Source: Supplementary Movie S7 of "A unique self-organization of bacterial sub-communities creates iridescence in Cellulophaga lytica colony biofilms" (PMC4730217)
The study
The authors ask what makes colonies of this rod-shaped marine bacterium iridescent. They compare iridescent and non-iridescent colonies (different strains and agar media) using optical measurements, electron microscopy, image analysis and physical modelling.

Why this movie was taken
It is one of a set of movies looking at live cells within colonies under conditions that do or do not give iridescence. This one shows strain CECT 8139 grown on marine agar (MA), in an iridescent zone of the colony. A 1 cm cube of agar carrying the colony was cut out and inverted on a coverslip, then filmed by time-lapse phase contrast with a 100x oil objective. There is no fluorescent marker; grey levels are phase contrast only. Single panel. The legend gives 2 x 1 min of recording, one photo every 3 s, so the file probably joins two sequences; its 115 frames do not match that interval, so the time per frame is uncertain. No clock or scale bar is visible in the frames supplied.

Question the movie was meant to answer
How are the cells arranged in this zone, and do they move, alone or together?

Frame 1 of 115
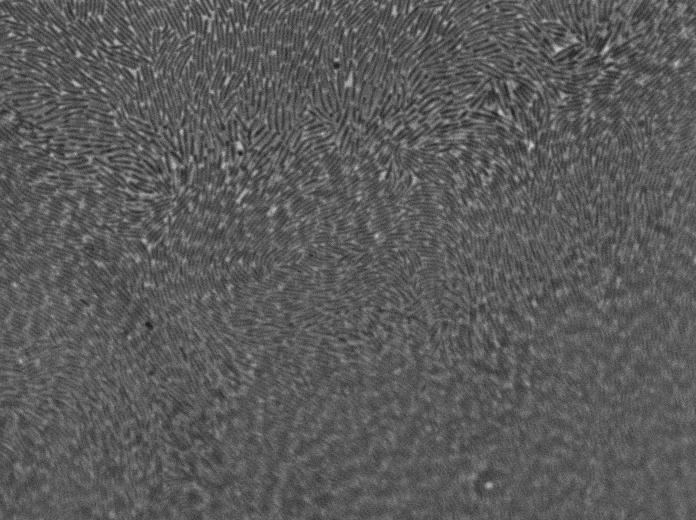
The system is a living colony of *Cellulophaga lytica*, a rod-shaped marine bacterium with no flagella. In related Bacteroidetes, cells glide by driving surface adhesins along the envelope with motors powered by the proton gradient, so each rod can travel along its length over agar or over its neighbours. Iridescence of this kind is a structural colour: rods of uniform width, packed with a regular spacing close to the wavelength of light, would diffract it much as a crystal does, without pigment. The movie therefore asks whether cells in an iridescent zone are locked in place or keep their order while moving.

At this moment the rods form a nearly confluent sheet, lying flat and side by side with their neighbours. They align over many cell lengths into domains that curve and fan, much like a nematic liquid crystal. Where domains of different direction meet, the packing is disturbed, and rods splay around small phase-bright gaps. Such alignment is expected when stiff rods crowd together, and gliding could reinforce it. Rods are poorly resolved in the lower part of the sheet, probably because it lies outside the focal plane, so disorder cannot be inferred there. One frame cannot show whether any cell moves.

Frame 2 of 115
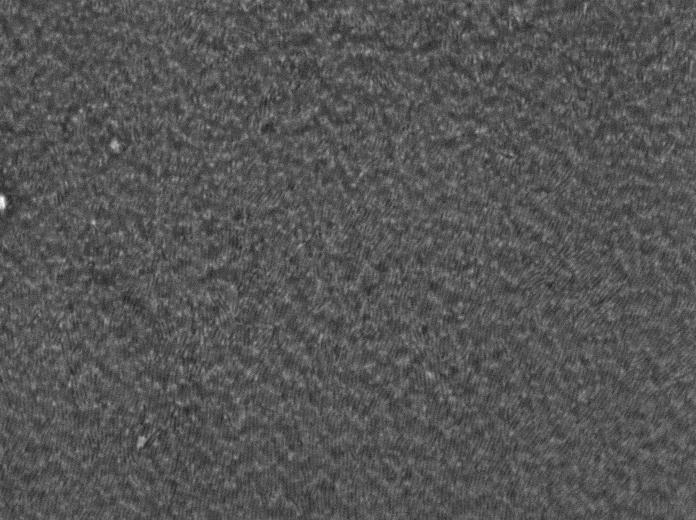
The colony almost certainly did not rearrange between these two frames. The curved domains, splayed junctions and gaps have all vanished at once, and none of the cells can be followed across. Gliding displaces rods progressively, so a different field or focal depth is the likelier explanation, and the first frame should not serve as the starting point for measuring movement.

The cells in this view still form a confluent layer, seen as fine, closely spaced striations that run parallel over short distances, most clearly on the right-hand side. The splayed junctions of the first view are not evident, which could mean more continuous packing, as a diffracting lattice would require. However, individual rods are barely resolved here, and overlying cell layers probably blur the contrast, so the degree of order remains uncertain. The few phase-bright bodies may be rounded or dead cells, or debris. Whether the rods move, alone or together, has to be judged from the frames that follow.

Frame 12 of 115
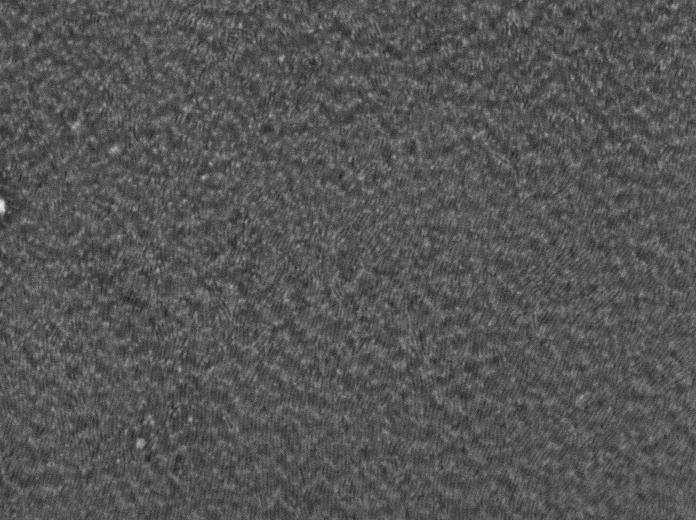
The colony is already moving: on the right-hand side, rods slide together along their own rows. The parallel striations there keep their direction while the texture inside them travels steadily downward, by about one rod width over these ten frames and fastest toward the right edge. Rows along the left margin slide the same way, while the layer just left of centre stays in place. Such shear cannot come from uniform sample drift. Movement along the cells' length is what gliding would produce, and it leaves the row pattern intact, as a diffracting lattice requires. Individual cells cannot be followed, so whether each rod propels itself or is carried remains open.

At a small packing defect in the upper right, a short line oblique to its neighbours gradually steepens and lengthens. One or a few misaligned rods are probably turning or sliding there, though a slight focus change could contribute. The defect moves less than the rows sliding past it, so it may lie in another layer. The phase-bright bodies shift only slightly.

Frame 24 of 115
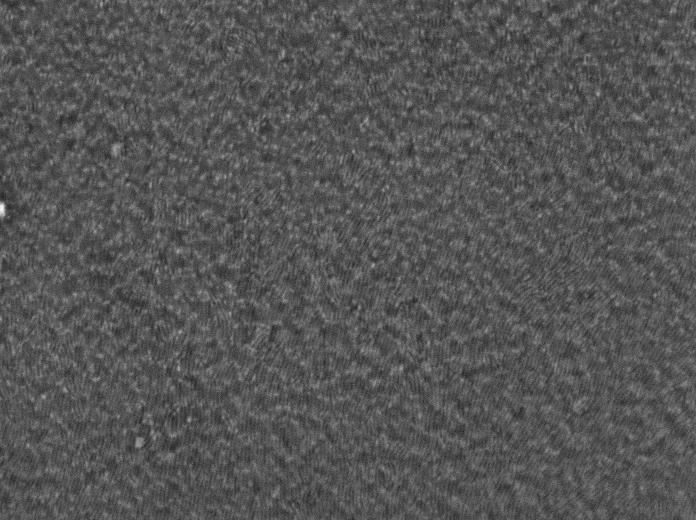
Rods on both sides of the field keep sliding along their rows while the large-scale order holds. On the right the texture advances downward by about another rod width without any turning of the rows, and along the left margin it moves the same way but more slowly than before. Left of centre the layer stays in place, and a small patch of rows there fades and reappears at the same spot. The fine grain therefore changes for two reasons: cells glide or are carried along the rows at the sides, and contrast flickers, through depth or focus, where nothing travels.

The oblique packing defect keeps its place and angle while rows pass it, but becomes shorter and fainter. This weakens my earlier reading of progressive turning: a few misaligned rods moving slightly in depth would fit as well.

The phase-bright body at the left margin creeps along that margin in the direction of the sliding rows, while the one in the lower left, beside the still region, hardly moves. The flowing layer probably carries the first.

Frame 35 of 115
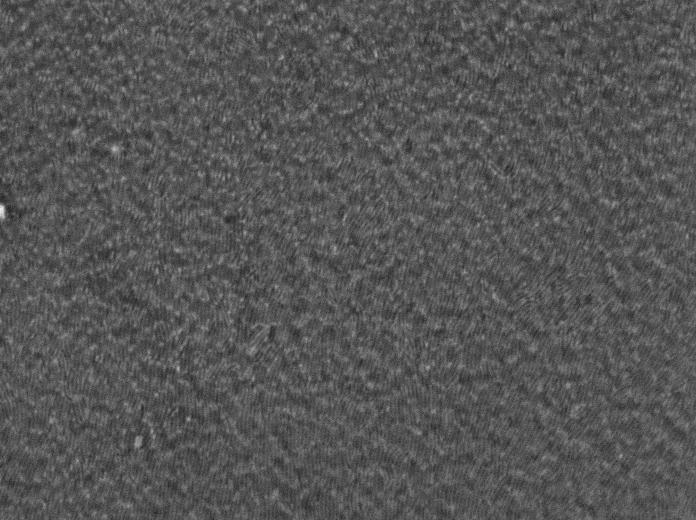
The colony keeps flowing along its rows without losing alignment. Rods on the right slide downward at an almost unchanged rate, about a rod width in this interval, and their rows keep their direction although contrast weakens in places. The left margin slides too, now at roughly half its initial rate, and the region left of centre remains still. The movement is thus a slow shear between neighbouring strips of parallel rods, with no turning domain. Individual rods cannot be followed through the changing fine grain.

The oblique packing defect stays near its site and becomes distinct again after its earlier fading. This reversal argues against misaligned rods being steadily reabsorbed into the lattice. Small changes in depth, of the cells or of the focus, explain it better.

The phase-bright body at the left margin creeps a little further in the direction of the rows beside it, while the two others on the left hardly move. It probably rides on the sliding strip, though its identity is unknown.

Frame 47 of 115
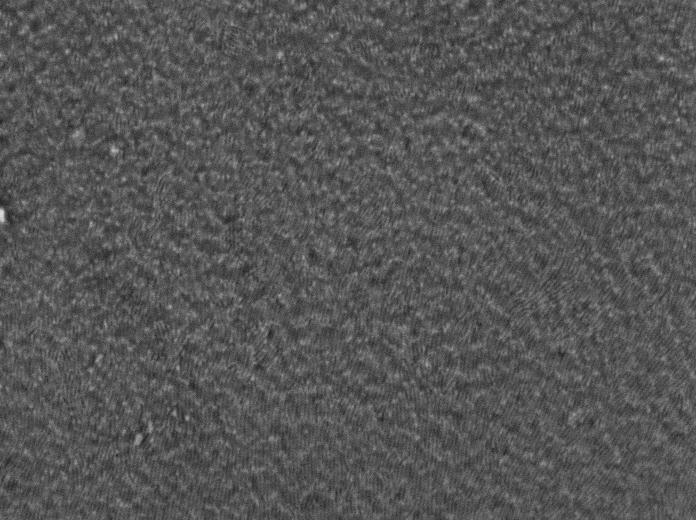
The rods on the right go on sliding along their rows, by about another rod width, while small reorientations happen in the quieter part of the layer. The rows keep their direction as the cells advance, so collective movement along the long axis does not disturb the alignment. The left margin slides only slowly now, and the region left of centre stays still.

In the lower left, at the edge of that still region, the phase-bright body, nearly upright before, tilts over and stays tilted, with a smaller body beside it. A short elongated body also becomes visible a little above them and persists to the end of this interval; it probably rose into focus, though its origin is unseen. The body at the left margin creeps on with the rows, while the tilting one shifts slightly the opposite way. Uniform drift cannot produce this. Shear between the sliding and still strips could turn the tilted body, although a change in depth is also possible.

The oblique packing defect keeps its angle and shifts slightly leftward, still lagging behind the rows around it.

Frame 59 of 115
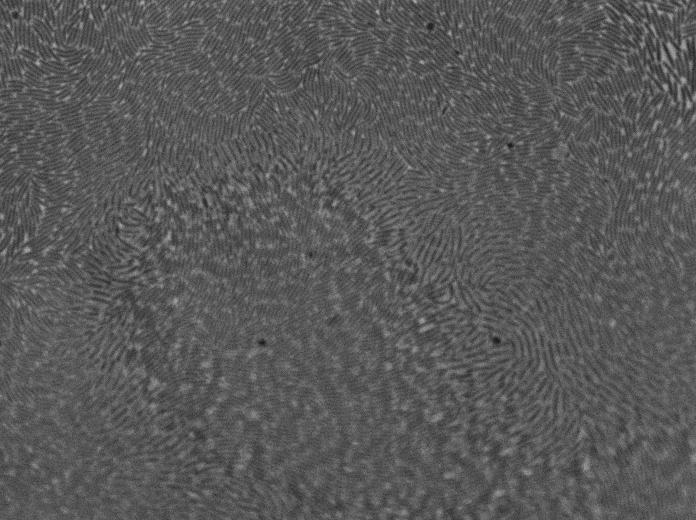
Up to the switch of view, rods on the right keep sliding along their rows at a slightly lower rate, the region left of centre stays still, and the left-margin body creeps on with the slow strip beside it. Since frame 2 the fastest rows on the right have advanced by roughly four to six rod widths without losing their alignment. The tilted body keeps its angle, while the short elongated body above it fades out of view. The whole texture then changes at once, which is probably the join to the second recording, so no movement can be inferred across it.

In this new view, the rods form a tightly packed sheet with good local alignment but a direction that bends over many cell lengths. On the right, rows arc around one point and fan out on its other side, like a comet-shaped defect in a nematic liquid crystal. Looser packing leaves bright gaps in the upper right corner. Inside a broad arch the rods blur, probably where the layer curves out of focus. In iridescent *C. lytica* biofilms examined elsewhere, cells form planar polycrystalline layers with grain boundaries (PMC10425352), so domains of different direction need not prevent colour.

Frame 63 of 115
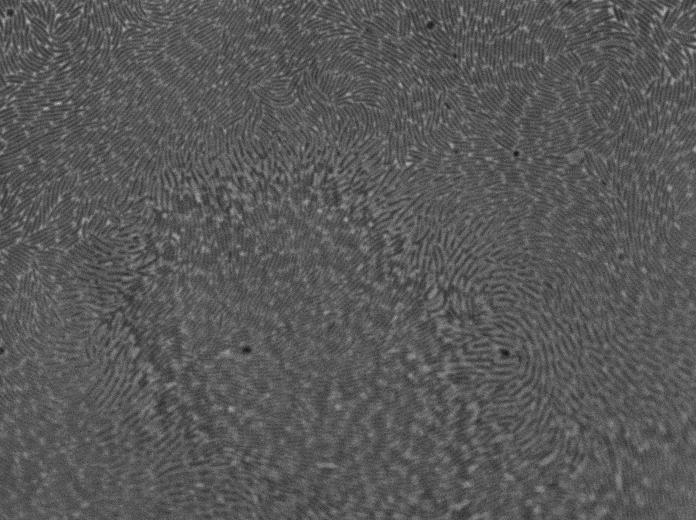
The rods in this second view are moving together, and much faster per frame than in the first: the sheet stays crowded and locally aligned, yet it deforms and its rows rearrange over four frames. Dark bodies lodged among the cells act as rough tracers. The one inside the blurred arch moves steadily to the left and slightly down with the texture around it, the one at the comet-shaped defect moves down and to the right, and one near the top barely shifts. In the lower right corner the rods travel the other way, up and to the left, by nearly a rod width per frame. Neighbouring parts of the layer therefore travel in different directions, which uniform stage drift cannot produce.

The rods in the upper right corner close most of their bright gaps and pack more tightly. At the splayed junction between domains, rows bend into a small loop while the junction itself persists, and the comet-shaped arc also survives. Order is thus maintained while rods exchange or shift neighbours, as in an active nematic. Gliding is the likely driver, though relaxation of the inverted agar could contribute. Single rods still cannot be followed reliably.

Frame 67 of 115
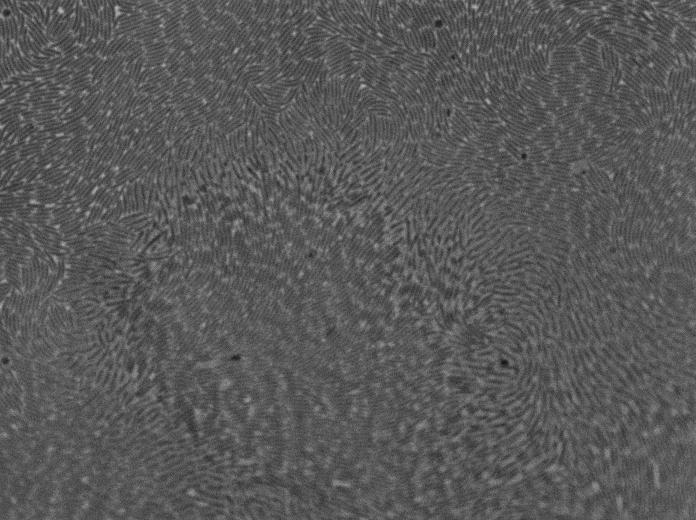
The rods keep deforming as a crowded sheet, with different neighbourhoods moving in different directions while the local alignment survives. The tracer bodies at the top and upper right move to the right, the one inside the blurred arch continues leftward and down, and the one at the comet-shaped defect moves almost straight down. The left-margin body moves down and rightward, so it approaches the arch body while the comet body draws away from it. This mixture of convergence and separation fits neither uniform drift nor simple spreading, which weakens agar relaxation as the sole cause. Local flow driven by gliding cells is more likely, though the bodies may lie at different depths.

The rods also rearrange between domains: rows at the arch's left shoulder cross more obliquely, a small whorl appears near the left margin, and the arch's upper band becomes more diffuse. The comet-shaped arc persists, so a defect can probably outlast the exchange of rods around it. Single cells remain untraceable.

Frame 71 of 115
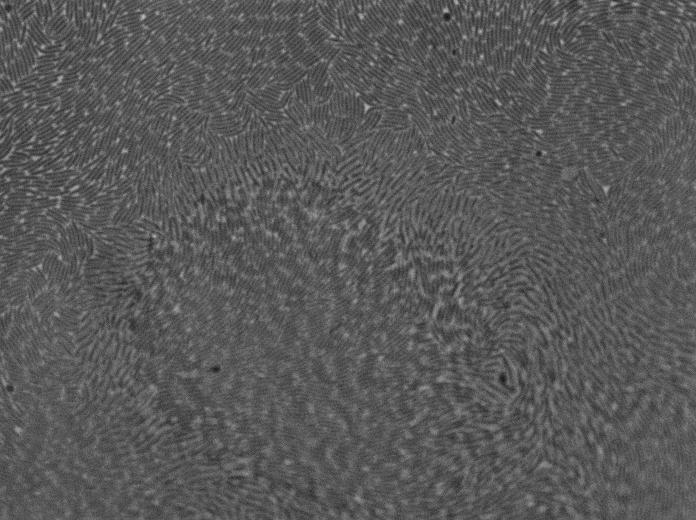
The rods keep flowing as a crowded sheet, and this flow now reshapes the comet-shaped defect itself. Its smooth arc sharpens stepwise into an angular bend around the dark body, while rows just above it fold into a separate arch. The body travels downward with the bend, so the defect is probably carried and distorted by moving rods. I earlier stressed that this arc persists; the disturbance does, but its shape does not.

Small triangular gaps open where differently oriented domains meet. One near the top appears early and remains, moving slightly downward; another opens later at the upper right. Three-way junctions are where stiff rods cannot pack together, so local stretching or mismatch there could expose space.

The other tracer bodies largely keep their divergent headings, with the left-margin one descending unevenly, fastest midway. Sustained, region-specific motion fits collective gliding, although slow deformation of the agar cannot be excluded and individual rods remain untraceable.

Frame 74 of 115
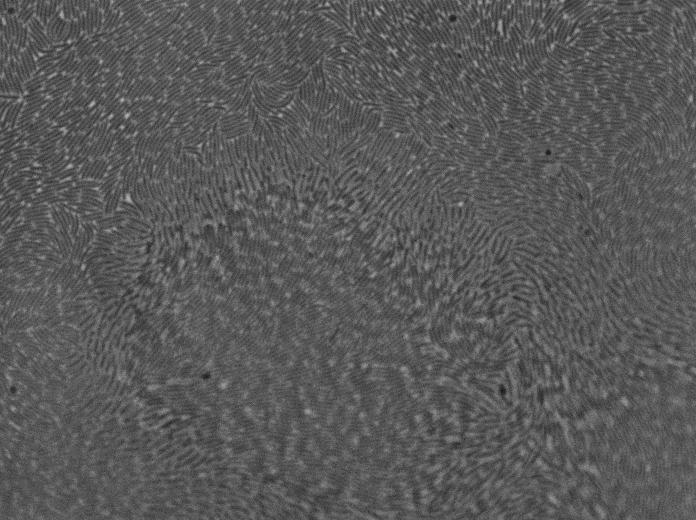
The rods keep flowing as a crowded sheet, and the comet-shaped disturbance now separates into two parts. The upper arch briefly sharpens into a peak, then rounds again, while the angular bend around the dark body keeps moving down with it. Rows between them lose their smooth continuity, and to the right of the body they break into short, disordered groups. The stream that began in the lower right corner now extends along this right flank, carrying rods up and to the left while the body and its neighbours descend. Opposing flows on the two sides probably shear this region and force rods to exchange neighbours, though a change of focus could exaggerate the disorder.

The gaps between domains prove short-lived: the upper-right one closes within a frame, the one near the top shrinks away, and another opens at the arch's left shoulder. Cells therefore seem to refill spaces that mismatch opens. At the splayed junction, rows bend into a clearer bowl.

Most tracer bodies keep their headings, but the left-margin one nearly stalls. A small elongated body in the upper right appears to turn progressively, consistent with local shear, although it may be debris.

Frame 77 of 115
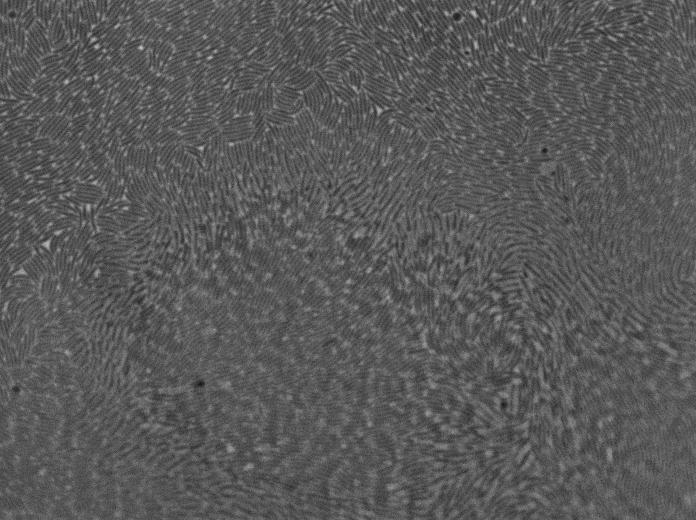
The crowded rods keep flowing, and strain now gathers at the boundaries between domains. At the comet-shaped disturbance, the upper arch broadens into nested rows, then gains a sharp seam on its right flank where rows of two directions abut. The dark body keeps descending, slowing slightly, while rods beside it stand along the direction of travel and the rows between it and the arch curl into a disordered patch. Extension between the two parts probably aligns rods near the body, though focus also affects this region.

At the splayed junction, the bowl gives way to compact packets of parallel rods meeting at steep angles. Larger triangular gaps open to its right and near the left margin by the third of these four frames, and gaps remain there in the last, so refilling is not always immediate.

The arch body continues leftward and down, but the upper-right tracer now creeps left, opposite to its earlier heading. Reversing local flow fits active gliding better than steady agar relaxation, without proving it.

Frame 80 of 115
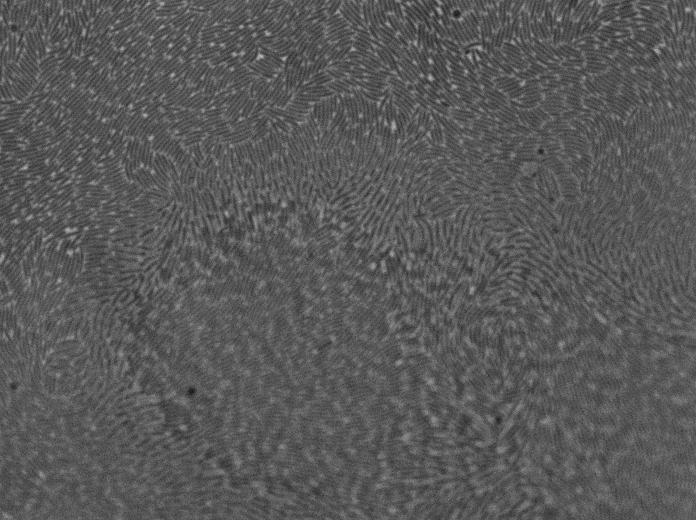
The rods keep exchanging neighbours as the sheet flows, smoothing order in one place while straining it in another. On the left, the steep packets at the splayed junction give way to longer, gently curved rows, and the triangular gaps beside them shrink and then close. Nearer the top, new gaps open, including a star-shaped one at the upper right, so open space appears at shifting sites of mismatch.

At the comet-shaped disturbance, the seam on the upper arch softens back into nested rows, and the patch below curls into partial rings. The dark body keeps descending at a steady pace, while rods on its right tilt from nearly upright to oblique, forming a V with those on its left. Local flow probably turns them, though fading contrast to the right suggests some rods leave focus.

The arch body moves on leftward and down, but the upper-right tracer wavers back and forth, so my earlier inference of reversing flow there was too strong. Collective gliding remains likely.

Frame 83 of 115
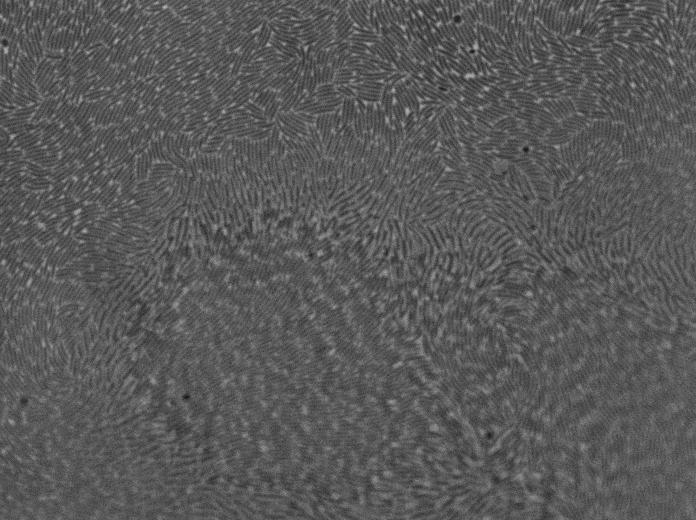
The rods keep flowing as a crowded sheet, and mismatch now concentrates above the arch's crest. Smooth rows there break into short packets of parallel rods meeting at steep angles, with small gaps at their corners, mostly in the last two of these four frames. On the left the opposite happens: the whorl near the margin opens into steeper rows and nearby gaps become less conspicuous, so stress probably shifts between neighbourhoods rather than building up everywhere.

At the comet-shaped disturbance, nested arcs and the partial rings below them survive. The dark body descends steadily but now also drifts left, and rods on its left line up into a long diagonal seam, one arm of a V that travels with it.

The upper-right tracer moves persistently left, as does a pale patch beside it, at a faster pace. This revives the reading of reversed flow there, which I had withdrawn. The left-margin and arch bodies converge. Such local, changing flow favours collective gliding, though single rods remain untraceable.

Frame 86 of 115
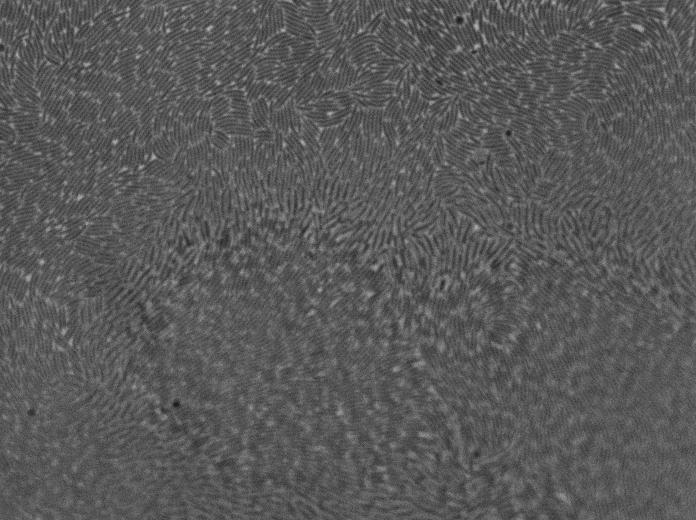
The rods keep flowing as a crowded sheet, and opposing flows now shear the comet-shaped disturbance apart. To its right, a broad stream of rods runs up and to the left by about a rod width per frame. The dark body at the disturbance's lower end, on the other side of that boundary, moves steadily down and left, while the upper-right tracer turns from leftward to up and left, with the pale patch beside it. The rods between them respond: the nested arcs open into a fan of nearly upright rods by the last two of these four frames, with a sharp bend on the right flank. Stretching flow tends to align stiff rods along its axis, although gliding along their own length could produce the same fan.

The left arm of the V persists, but its right arm, which borders the stream, and the dark body fade, so some rods there probably leave focus. Above the arch's crest, packets regroup into curved and lens-shaped domains, so mismatch relocates without disappearing.

The left-margin body stops moving rightward and simply descends, while the topmost tracer hardly moves. Flow thus remains local, as expected for collective gliding, but single rods still cannot be traced.

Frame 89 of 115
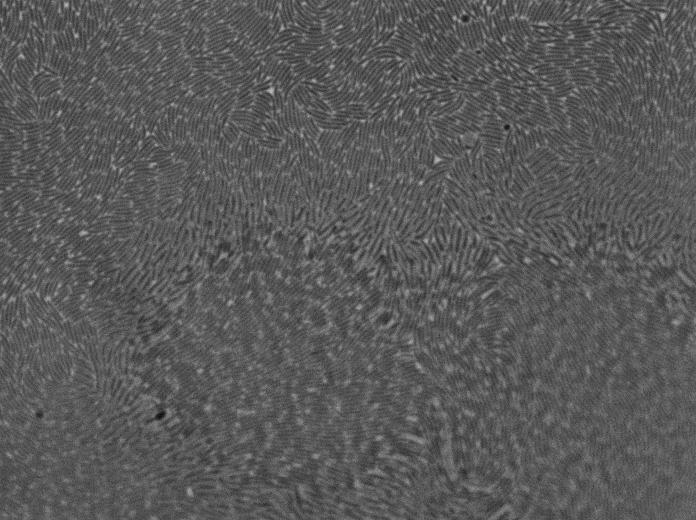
The rods keep flowing as a crowded sheet, and the stretched comet-shaped region becomes more ordered along its axis. Its fan of nearly upright rods becomes longer and clearer in the last two frames, while the left arm of the V steepens until it too stands almost upright. Rods to its left now appear nearly horizontal, so two sharply different orientations meet there. On the right, the stream continues up and to the left, against the movement of the V. Local flow probably turns and sorts these rods, although some simply come into focus.

The dark body at the V keeps moving down and left at nearly its earlier pace, and fades. The upper-right tracer stalls and edges back, while the nearby pale patch continues up and left. They therefore do not move as one unit, which weakens the idea of a simple pull from both ends.

The left-margin body resumes its rightward motion as the arch body moves leftward and down, fastest at the end, so they converge. A gap near the left margin closes within a frame, but one above the fan persists. Neighbour exchange thus remains local and uneven, as collective gliding would predict.

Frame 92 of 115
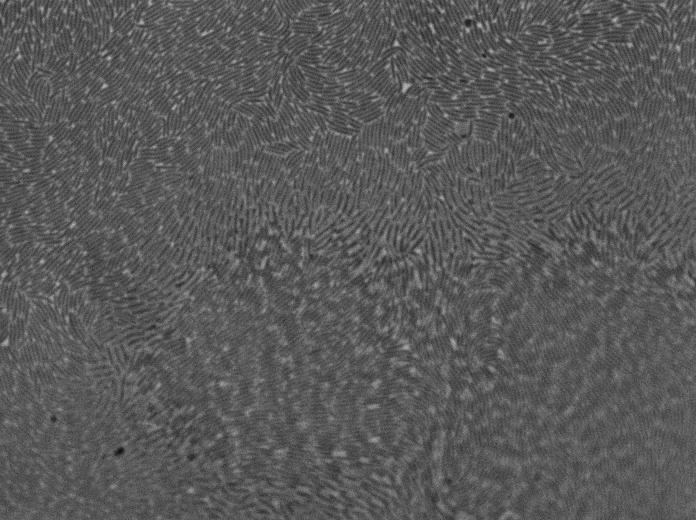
The crowded rods keep flowing, and the leftover comet-shaped region now organises into an upright seam between two domains. To the right of the seam a wide stream runs up and to the left, while to its left the texture creeps left and down, so the seam lies where opposing flows meet. Below the fan, a long phase-bright thread turns from slightly tilted to nearly vertical, and the dark body at its foot drifts left and down with it. Rows on its left bend into nested arcs, and a partial ring to the right of the fan survives and lengthens downward. The thread could be an elongated cell or a narrow gap, and much of this area lies near the limit of focus.

Gaps remain short-lived. The one above the fan, which I called persistent, fades and closes, while a triangular one opens near the top only in the last frame, so rods refill old space as new mismatch exposes more.

The arch body accelerates to roughly three times its earlier pace as it moves left and down in line with its own elongated shape, and the left-margin body creeps toward it. Such sudden, local speed fits entry into a faster gliding stream better than slow agar deformation, though it does not prove it.

